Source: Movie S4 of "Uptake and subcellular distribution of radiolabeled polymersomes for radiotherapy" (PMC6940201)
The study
The authors add polymersomes (hollow nano-carriers made of block copolymers, intended to carry alpha-emitting radionuclides) to cultured cells. They use several kinds of microscopy to study whether and how cells take them up, and where they are found in the cell.

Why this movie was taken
It is part of the live-cell imaging of polymersomes, here together with a label for microtubules. The cells are living PNT2C2 cells (human prostate epithelial line) transiently expressing Tubulin-YFP, which marks microtubules (green). Polymersomes about 80 nm in diameter carry the membrane dye PKH26 (red); in these uptake experiments they were added at 1E11 per mL. No radionuclide is mentioned for this experiment. Single panel, high-speed spinning disk confocal microscopy. The printed clock runs from 0 to 74 s over 300 frames, about 0.25 s per frame (the methods state intervals of 500 or 1000 ms). 0 s is the start of imaging. Scale bar 10 µm according to the text.

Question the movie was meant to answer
Where are the polymersomes relative to the cell and its microtubules, and how, if at all, do their positions change over time?

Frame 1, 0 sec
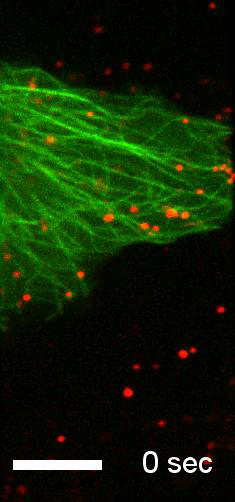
This PNT2C2 cell has spread a broad extension over the substrate, with microtubules fanning out from the cell body, which lies mostly out of view, toward the edge. Tubulin-YFP shows thick bundles splitting into single, gently curved filaments. They nearly reach the upper and lower margins, but the very tip is cut off by the field of view, so some tracks continue beyond it. In most spread cells the plus ends point outward, so dynein would carry endosomes toward the cell centre and kinesins would carry them back out. An 80 nm polymersome has no motor-binding machinery of its own. It would normally have to be endocytosed first, then ride inside a vesicle that recruits motors. The movie therefore tests whether PKH26 spots move along these tracks, jiggle in place or stay fixed.

At the start, polymersomes are both over the cell and outside it. Many spots over the extension lie on or beside microtubules, and a string of them gathers near the cut-off tip. In such a dense network some overlap is expected by chance, and one optical section cannot separate internalised carriers from those stuck to the membrane. The spots outside, probably on the glass, drifting in medium or inside unlabelled cells, offer a comparison. Single carriers are below the resolution limit, so the larger, brighter spots are probably clusters or vesicles holding several. Only motion can now suggest which are cargo.

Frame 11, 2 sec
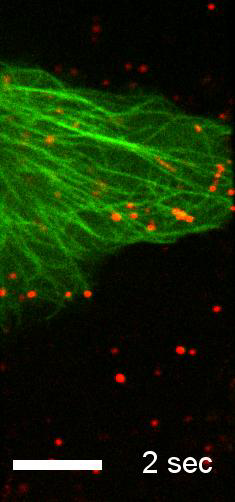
At least some polymersomes now behave as motor-driven cargo, so they were probably endocytosed before imaging began. One spot in the extension hardly moves at first, then runs about 3.5 µm outward along the microtubules until the tip leaves the view, at 2–3 µm/s, a direction suggesting kinesin. Another wavers beside a bundle before becoming a streak about 2 µm long, parallel to the filaments and reaching toward the cell body. This is probably a fast, dynein-like run blurred by exposure, though a stretched tubular endosome could look similar. A third reaches the lower lobe's edge within about a second and stops. The large cluster mostly jostles in place, perhaps tethered or pulled by opposing motors.

Spots outside shift too, some by 2–3 µm, so they are a weak comparison. A free 80 nm particle should wander farther; these may be aggregates, loosely attached, or inside neighbours lacking Tubulin-YFP, since expression is transient.

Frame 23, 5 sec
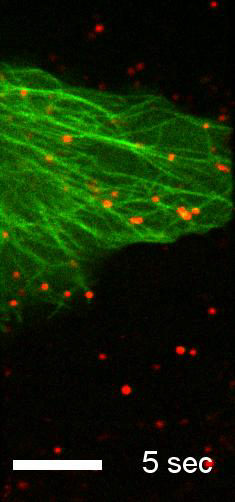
Two polymersome-loaded vesicles now pass each other on the long central bundle. The one caught earlier as a streak continues inward for about 10 µm in 1.5 s, while another from nearer the cell body runs about 10 µm outward. They overlap for an instant, then separate, so crossing on neighbouring filaments is the simplest reading, although an exchange at the meeting point cannot be excluded. Both cover 6–7 µm/s by the printed clock. Purified KIF1A, a fast kinesin, averages 1.8 µm/s (PMC7939386), so conditions inside the cell or an underestimated frame interval must account for the difference. Directed two-way runs make surface-stuck carriers a poor explanation for the moving ones.

Near the tip the string breaks up: one spot leaves its neighbour, runs 4–5 µm inward within about a second, then stops abruptly. Another appears to peel off the large cluster and head inward, so the cluster is probably several separate vesicles. Nearer the cell body one spot advances about 2 µm outward, and near the lower edge two converge and travel as one, fused or too close to resolve.

The main bundles barely shift, so the vesicles move along them rather than with them. Outside, a bright pair stays put, ruling out stage drift, while another spot wanders over 1 µm.

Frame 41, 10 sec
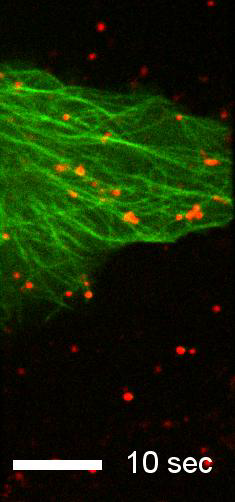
Neighbouring microtubules now carry polymersome-loaded vesicles in opposite directions at the same time. One vesicle runs inward for about 9 µm in 5 s, fast at first and then slower, as expected if dynein dominates. It passes a larger one going outward, which covers almost 5 µm in under 2 s and stops beside another near the lower margin. The two touch but stay distinguishable, so they are probably docked or held close rather than fused.

Near the long central bundle, one vesicle creeps outward and then appears to reverse, streaking inward along the bundle in bursts until it reaches a paused vesicle. A reversal suggests both motor types on one vesicle, with the balance between them shifting. Closer to the cell body, another moves sideways across the filaments to join a neighbour, probably by switching tracks. The far-edge cluster keeps changing shape and releases a spot that stays nearby, supporting several separate vesicles. Outside, the bright pair remains fixed.

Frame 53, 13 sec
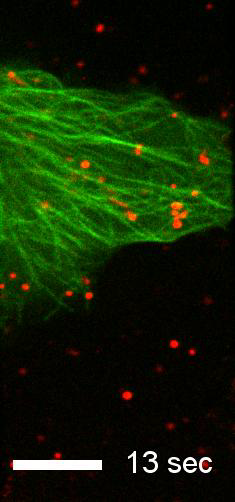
The docked pair near the lower margin now separates, confirming that contact between these vesicles need not mean fusion. A small vesicle first leaves the large cluster farther along the lower margin and runs about 2 µm inward to the pair. The pair's upper member, possibly carrying the newcomer, then heads outward 3–4 µm in roughly 1.5 s and stops against the same cluster. The cell is therefore exchanging polymersome-loaded vesicles between resting sites.

Another vesicle advances about 6 µm outward in bursts, while one from near the tip runs nearly 4 µm inward, pauses close by, then edges back out. Those on the long central bundle now travel about 4 µm outward along it, again suggesting that the balance between kinesin and dynein shifts, perhaps helped by track switching.

Outside, the larger member of the bright pair shifts somewhat under 1 µm away from its partner; other outside spots hold still, so stage drift remains unlikely.

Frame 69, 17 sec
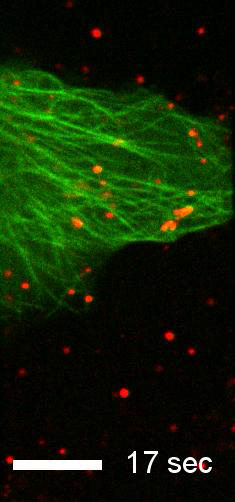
The vesicles on the long central bundle reverse again. They run about 4 µm inward in roughly 1.5 s, separate into two, then creep back outward by 1–2 µm. Only one dim spot remains, through overlap or because the other left focus. This favours motors of both polarities staying on each vesicle and alternating. In reconstituted systems, vesicles carrying only dynein and a kinesin-3 run, pause and reverse without further regulators (PMC10662051).

Others show different rhythms. One larger vesicle nearer the cell body jumps about 2 µm outward, pauses over 2 s, then jumps about 2 µm again, while one near the lower lobe creeps inward at about 0.6 µm/s. Pauses may reflect motor tug-of-war, crossing filaments or crowding.

At the lower margin, one resting vesicle slips inward and returns before the group regroups as two elongated clusters. The cluster nearer the tip is drawn about 3 µm along curved filaments inside the margin and resolves into two spots about 1.5 µm apart, leaving fusion unproven. Outside, bright spots creep only about 1 µm, without comparable dashes.

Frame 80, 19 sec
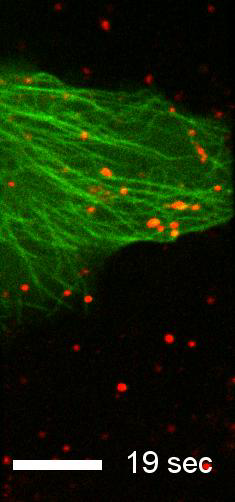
A large polymersome-loaded vesicle, probably the one that earlier moved in jumps, now makes the longest outward run yet by a large vesicle. It covers about 8.5 µm in roughly 2.5 s, quickest at first, and stops beside the lower-margin group. At over 3 µm/s it outpaces purified kinesin-3s such as KIF16B (0.8 µm/s, PMC10662051) or KIF1A (1.8 µm/s, PMC7939386). Faster motility inside cells could explain this, as could a printed clock that runs short. A heavy load evidently does not prevent fast transport.

The lower-margin group was already loosening before it arrived, and ends as at least three spots; the neighbouring cluster also sheds one. These clusters therefore contain separable vesicles. Near the far edge, another group draws together, then spreads again.

The vesicle on the long central bundle pauses, then runs about 4 µm inward and briefly resolves into two, so overlap explains its earlier single appearance better than loss of focus. A small vesicle nearby jumps up to about 2 µm outward and halts. Two in the lower lobe barely move, while outside spots shift about 1–1.5 µm at most.

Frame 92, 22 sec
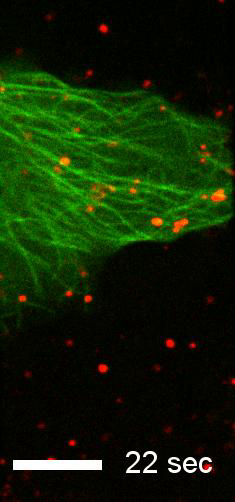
The cell now carries a whole vesicle group toward its tip. The elongated cluster near the lower margin follows its smaller leading member about 4–5 µm outward in 3 s, then packs against a vesicle already there, close to where the extension leaves the view. Travel as a train suggests shared tracks or tethering. The neighbouring lower-margin group instead detaches from its large vesicle and compacts, again showing contact without fusion.

In the middle of the extension, a large vesicle hovers, then darts nearly 4 µm inward in about half a second before slowing. Roughly 7 µm/s is extreme for dynein; elastic recoil may help, or the clock may overstate the frame rate, since the methods give longer intervals. Another vesicle moves about 3–4 µm outward along its bundle, dims and wavers, probably partly out of focus.

Near the tip, one vesicle moves outward trailing a thin PKH26 strand that lasts over a second, so it is probably a stretched endosomal tubule, though closely spaced vesicles remain possible. Outside, one spot wanders 2–3 µm, so large displacement alone does not prove motor transport.

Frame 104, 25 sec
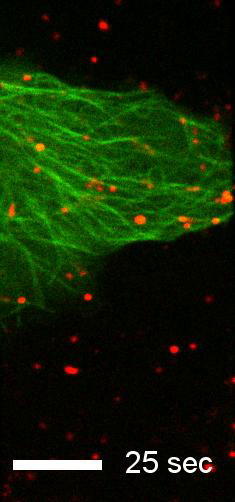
The compact group at the lower margin now breaks up, so its close packing was probably temporary tethering rather than fusion. Its leading vesicle travels about 3 µm outward along the marginal bundle at about 1.5 µm/s, a kinesin-like pace, while the two left behind draw apart. The group carried toward the tip a moment ago stays packed there, but vesicles leave its neighbourhood: one runs nearly 5 µm inward within about a second, and a second follows about 3 µm and then hovers. The cell thus keeps recycling cargo from the tip.

Near the upper edge, a vesicle runs about 8 µm outward in 1.5 s, partly as a streak along a bundle, then probably turns onto a crossing filament and fades. The large central vesicle moves another 3 µm inward, stretching briefly before a quick step, as if motors pulled against a tether.

Outside, a bright spot creeps about 1.5 µm, then dashes about 2 µm within a second while neighbouring spots barely move. Such a directed run strengthens the idea that some outside spots lie inside unlabelled cells.

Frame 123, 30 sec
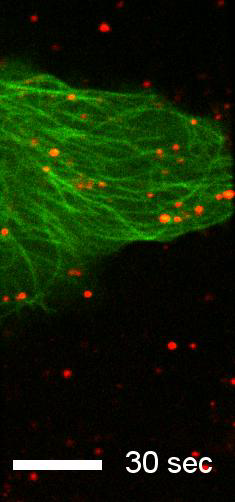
Vesicles carrying polymersomes now appear to switch microtubule tracks, the clearest case so far. One pauses beside a bundle in the outer half of the extension, then streaks obliquely off it about 2.5 µm inward in half a second. A faint slanting filament runs close to this path, so the vesicle probably transferred where the two cross. It drifts another 1–2 µm inward, then edges back out.

Nearer the cell body, a vesicle apparently makes a dynein-like inward run of nearly 6 µm in under a second, caught as a streak, and stops beside or overlapping another. The large vesicle near the lower margin sits for about 2 s, elongates, jumps about 1.6 µm outward and creeps on, while the large central vesicle also edges about 1.5 µm outward, reversing its earlier inward trend. Along the upper bundle, another advances over 5 µm outward in bursts, while a dim streak mid-extension resolves into two vesicles that move outward one after the other.

The cluster near the tip compacts, then opens into two spots. Outside, the pair barely moves, while two spots vanish, probably by drifting out of focus.

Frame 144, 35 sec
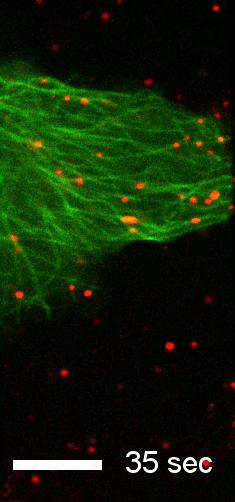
The cell is still carrying polymersome-loaded vesicles both ways, and large compartments can be drawn inward from the margin too. Near the lower margin, the large vesicle and its neighbours jostle and overlap for about 3 s. A smaller one leaves inward and stops, then the large one runs nearly 4 µm inward in about 1.5 s, draws level and elongates. Elongation may reflect opposing motors pulling, as in reconstituted vesicles that stretch during pauses (PMC10662051), or unresolved vesicles.

A smaller vesicle just above runs about 7 µm inward, peaking near 6 µm/s as a streak, then halts, a dynein-like burst. Meanwhile one on the bundle above advances about 4 µm outward in steps, and another follows the curved filaments about 3.5 µm to the upper outer margin at roughly 1 µm/s, then stops.

The cluster near the tip resolves into three vesicles. One slips outward beyond the view, since the extension continues there, and another leaves about 2.5 µm inward before pausing. The large central vesicle reverses, creeping 2 µm inward. Outside, the bright pair barely moves, so stage drift cannot explain these opposing runs.

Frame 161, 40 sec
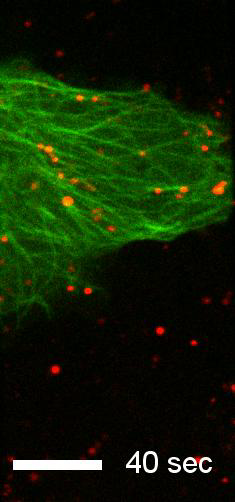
A large polymersome-loaded compartment is drawn from near the lower margin toward the cell body in bursts. It moves about 2 µm, almost stalls for 2 s, then jumps roughly 3 µm in under a second, a dynein-like sprint. Once elongated, it is now nearly round, which fits relaxing tension, although closely packed vesicles could also rearrange. A smaller vesicle takes a similar route behind it: it runs about 5 µm inward along the lower margin, reverses by about 1 µm, rests, then sprints another 5–6 µm inward as a streak.

In mid-extension, two vesicles converge on one microtubule bundle. The first streaks about 3 µm outward along it, then slows; the second approaches from below, joins the bundle and stops about 3 µm behind. The shared track seems to merge traffic, though what halts both is unclear. A vesicle above them creeps inward, then jumps about 2 µm.

The group near the tip gains a neighbour and packs tightly, whereas the group near the cell body shifts slightly outward and resolves into three vesicles. Outside, the pair's larger member drifts steadily about 2 µm while its partner stays put, without the bursts and pauses seen along microtubules.

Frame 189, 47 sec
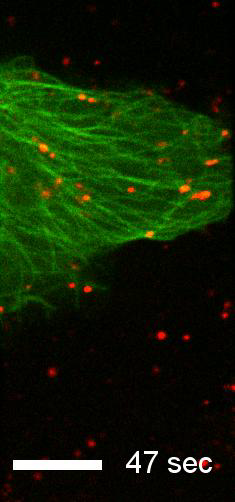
The cell now imports a polymersome-loaded vesicle from the part of the extension beyond the view. It appears where the tip is cut off, sweeps inward along the curved marginal filaments, turns sharply onto a slanting bundle and reaches a resting vesicle, about 10 µm in 1.5 s. The hairpin shows that tracks meet near the lower margin and that vesicles can change between them at speed.

The pair stalled on the mid-extension bundle closes to about 1.5 µm, then breaks up: its trailing vesicle reverses, runs some 5 µm inward in about 2 s, then parks. So the halt was temporary, and dynein probably took over. A vesicle near the lower margin waits 4–5 s, then dashes over 4 µm outward within a second and slips back about 1 µm at the cell edge.

The large round compartment lingers beside the vesicles near the cell body, then drifts about 2.5 µm inward while becoming dim and diffuse. It probably left the focal plane, though splitting is possible. Near the tip, the big cluster creeps inward, and a small vesicle separates, then closes up again.

Outside, two spots wander about 1 µm and drift back, more like diffusion than these directed runs.

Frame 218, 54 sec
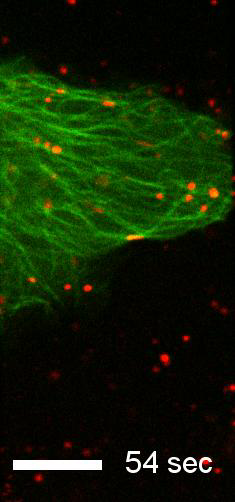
The cell now sends vesicles around a hairpin joining the marginal and slanting bundles, in both directions. The vesicle waiting at the lower margin dashes outward along the marginal bundle, doubles back onto the slanting one and stops there, nearly 7 µm of path in just over a second. About 2 s later it runs outward again along the slanting bundle and passes below the tip cluster. Just afterward a vesicle, probably from beside that cluster, takes the reverse route. It rounds the bend and streaks some 10 µm inward along the marginal bundle in about 1.2 s, the fastest run so far. Its direction fits dynein, but 8 µm/s by the printed clock is extreme.

Along the upper bundle, a closely spaced pair splits: one vesicle runs about 2 µm inward within a second, then creeps, while the other waits about 3 s before running about 3 µm outward. They end nearly 7 µm apart, so each probably carries its own balance of dynein and kinesin.

The tip cluster first rounds up, then opens into at least three separate vesicles, again showing crowding without complete fusion. Outside, the pair's larger member drifts steadily about 2.5 µm while its partner stays put.

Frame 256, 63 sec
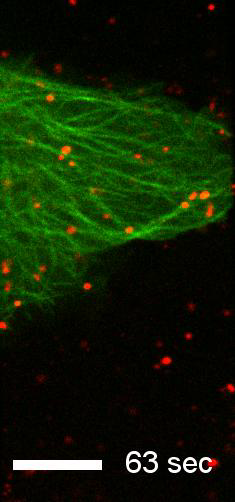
The cell exchanges polymersome-loaded vesicles with the part of its tip beyond the view. A small vesicle and then a large bright one enter there, linger near the resting cluster for about 3 s, and slip back out of view with others that joined them. The elongated spot left behind, drawn 1–2 µm away from the cluster toward the lower margin, comes from a different vesicle beside the cluster. Emptying of this zone is therefore traffic past the view, not loss of cargo.

The vesicle on the upper bundle that had just run outward now appears to streak back about 6 µm in roughly 2 s, then parks beside another for the remaining 6 s. This fits dynein taking over from kinesin, although the fast stretch makes its identity probable rather than certain. At the upper outer margin, a pair splits. One vesicle stays while the other travels about 6 µm inward at nearly 1 µm/s, steadier than the earlier bursts.

A large vesicle drops onto the slanting bundle, slips inward, then climbs about 2 µm back to the group. The vesicle that sprinted inward along the marginal bundle now stays near the bundle junction, shifting only 1–1.5 µm. Outside, the bright pair barely moves.

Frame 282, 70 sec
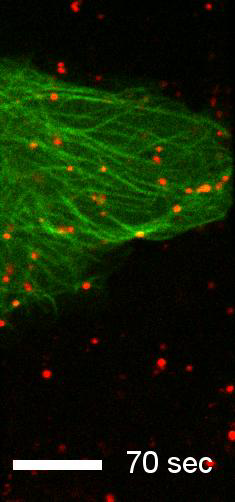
The cell now holds one vesicle in repeated reversal rather than long-range transport. At the bundle junction, it shuttles about 2 µm outward, back, outward and back again, then edges outward. The nearby lower-lobe spot stays still, so this is not stage movement. Kinesin and dynein probably alternate on this vesicle, although switching between crossing microtubules could contribute.

At the far edge, several vesicles advance, pack into one elongated mass, then string out inward over about 5 µm, the large one moving little more than 1 µm. One joins the vesicle on the slanting bundle for about 2 s before they separate, so this contact too was reversible. Another vesicle moves inward above them; it could have come from that pair or from the edge group.

Near the large central vesicle, two small companions leave outward: one travels about 3.5 µm, while the other turns back. Outside, one spot brightens almost in place, probably by entering focus, without comparable shuttling.

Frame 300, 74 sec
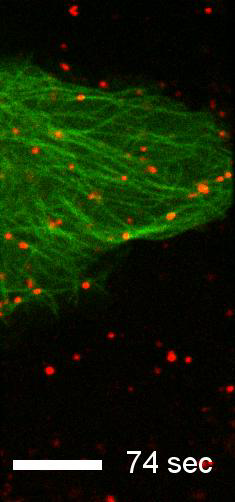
The junction vesicle ends its shuttling with an inward step: after one more back-and-forth of about 1 µm it jumps just over 1 µm inward and rests, again suggesting a shift toward dynein. Elsewhere the cell still moves polymersome-loaded vesicles both ways. One on the upper bundle slides about 3 µm outward, fast at first and then creeping, and the small companion released earlier advances another 2.5 µm along its filaments. In mid-extension, vesicles instead shift 1–2 µm inward.

Near the tip, the large vesicle stays. Its outermost neighbours move out to where the view ends, and two vesicles later come back inward from there and separate, while smaller ones trail on its inner side. The large central vesicle briefly resolves into two before they overlap again. The lower-lobe spot remains still.

Outside, a close pair just above the cell separates to over 2 µm, so loose contact is not unique to labelled cells. These may be weakly bound aggregates or cargo in an unlabelled neighbour.

Overall, the movie supports intermittent, reversible microtubule transport of internalised polymersomes. It does not identify the motors or compartments, or prove microtubule dependence, which would require depolymerising the filaments.

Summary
This PNT2C2 cell probably carries polymersomes inside endosomal vesicles, using microtubules as two-way tracks. Motors would explain the alternating runs, pauses and reversals. PKH26 spots lie among the Tubulin-YFP filaments from 0 s, so uptake probably preceded imaging. Between 2 and 5 s two vesicles pass each other on the long central bundle, each running about 10 µm. At 13–19 s vesicles there reverse repeatedly while a large one travels about 8.5 µm outward. A group is carried toward the tip by 22 s and stays packed there, while a separate lower-margin group breaks up by 25 s. Probable track switching is seen by 30 s. From 35 to 47 s a large compartment moves inward in bursts, then fades from focus. Between 44 and 54 s vesicles take a hairpin between the marginal and slanting bundles both ways, one streaking about 10 µm inward. Until 74 s vesicles shuttle, pack and separate. The tip is cut off by the view, and vesicles repeatedly enter and leave there, so net redistribution cannot be judged.

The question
The movie answers this partly. Polymersome signal lies within the cell's outline, often on or beside microtubules, and also outside it (0, 13, 25, 47 and 74 s). Many spots change position by intermittent, reversible runs along filaments, best seen at 5, 10, 19, 47 and 54 s, while a lower-lobe spot stays almost still for long periods. Outside spots mostly creep or wander, with an occasional dash at 25 s, and some stay put while others move, arguing against stage drift. In companion membrane-labelled movies, spots lie inside cells and the surroundings are nearly empty, so some outside spots here may sit in unlabelled neighbours. Directed runs argue strongly for internalised cargo, but the movie shows neither entry nor compartment identity. Dependence on microtubules remains unproven without depolymerisation.

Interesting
First, vesicles gather near the tip, exchange members and separate again (13, 54 and 70 s). This could be a resting site where outward tracks converge, with tethering but little fusion. I am confident of the separations, less so of tethering; whether tracks end there is unknown, because the tip lies outside the view. A wider field, two differently dyed polymersome batches and Rab5/Rab7 markers would test this.

Second, the fastest runs reach 5–8 µm/s by the printed clock, in both directions (5, 47 and 54 s), several times purified kinesin-3 speeds (0.8 µm/s for KIF16B, PMC10662051; 1.8 µm/s for KIF1A, PMC7939386). The methods' intervals and three companion movies' clocks give 0.5 or 1 s per frame, which would lower these speeds two- to fourfold, into a more usual range. I am confident of the distances, not the speeds. Verified frame times, then separate kinesin and dynein inhibition, would test this.

Third, the microtubule bundle along the lower margin gains Tubulin-YFP signal while the rest of the extension fades, from about 1.1 to 1.7 times the mid-extension mean, mostly by 40 s. Bundling, growth or a focus change could explain it; the relative brightening is measured, its cause is a guess. EB3 comets and z-stacks would separate these, and vesicle tracking would show whether the hairpin traffic follows.

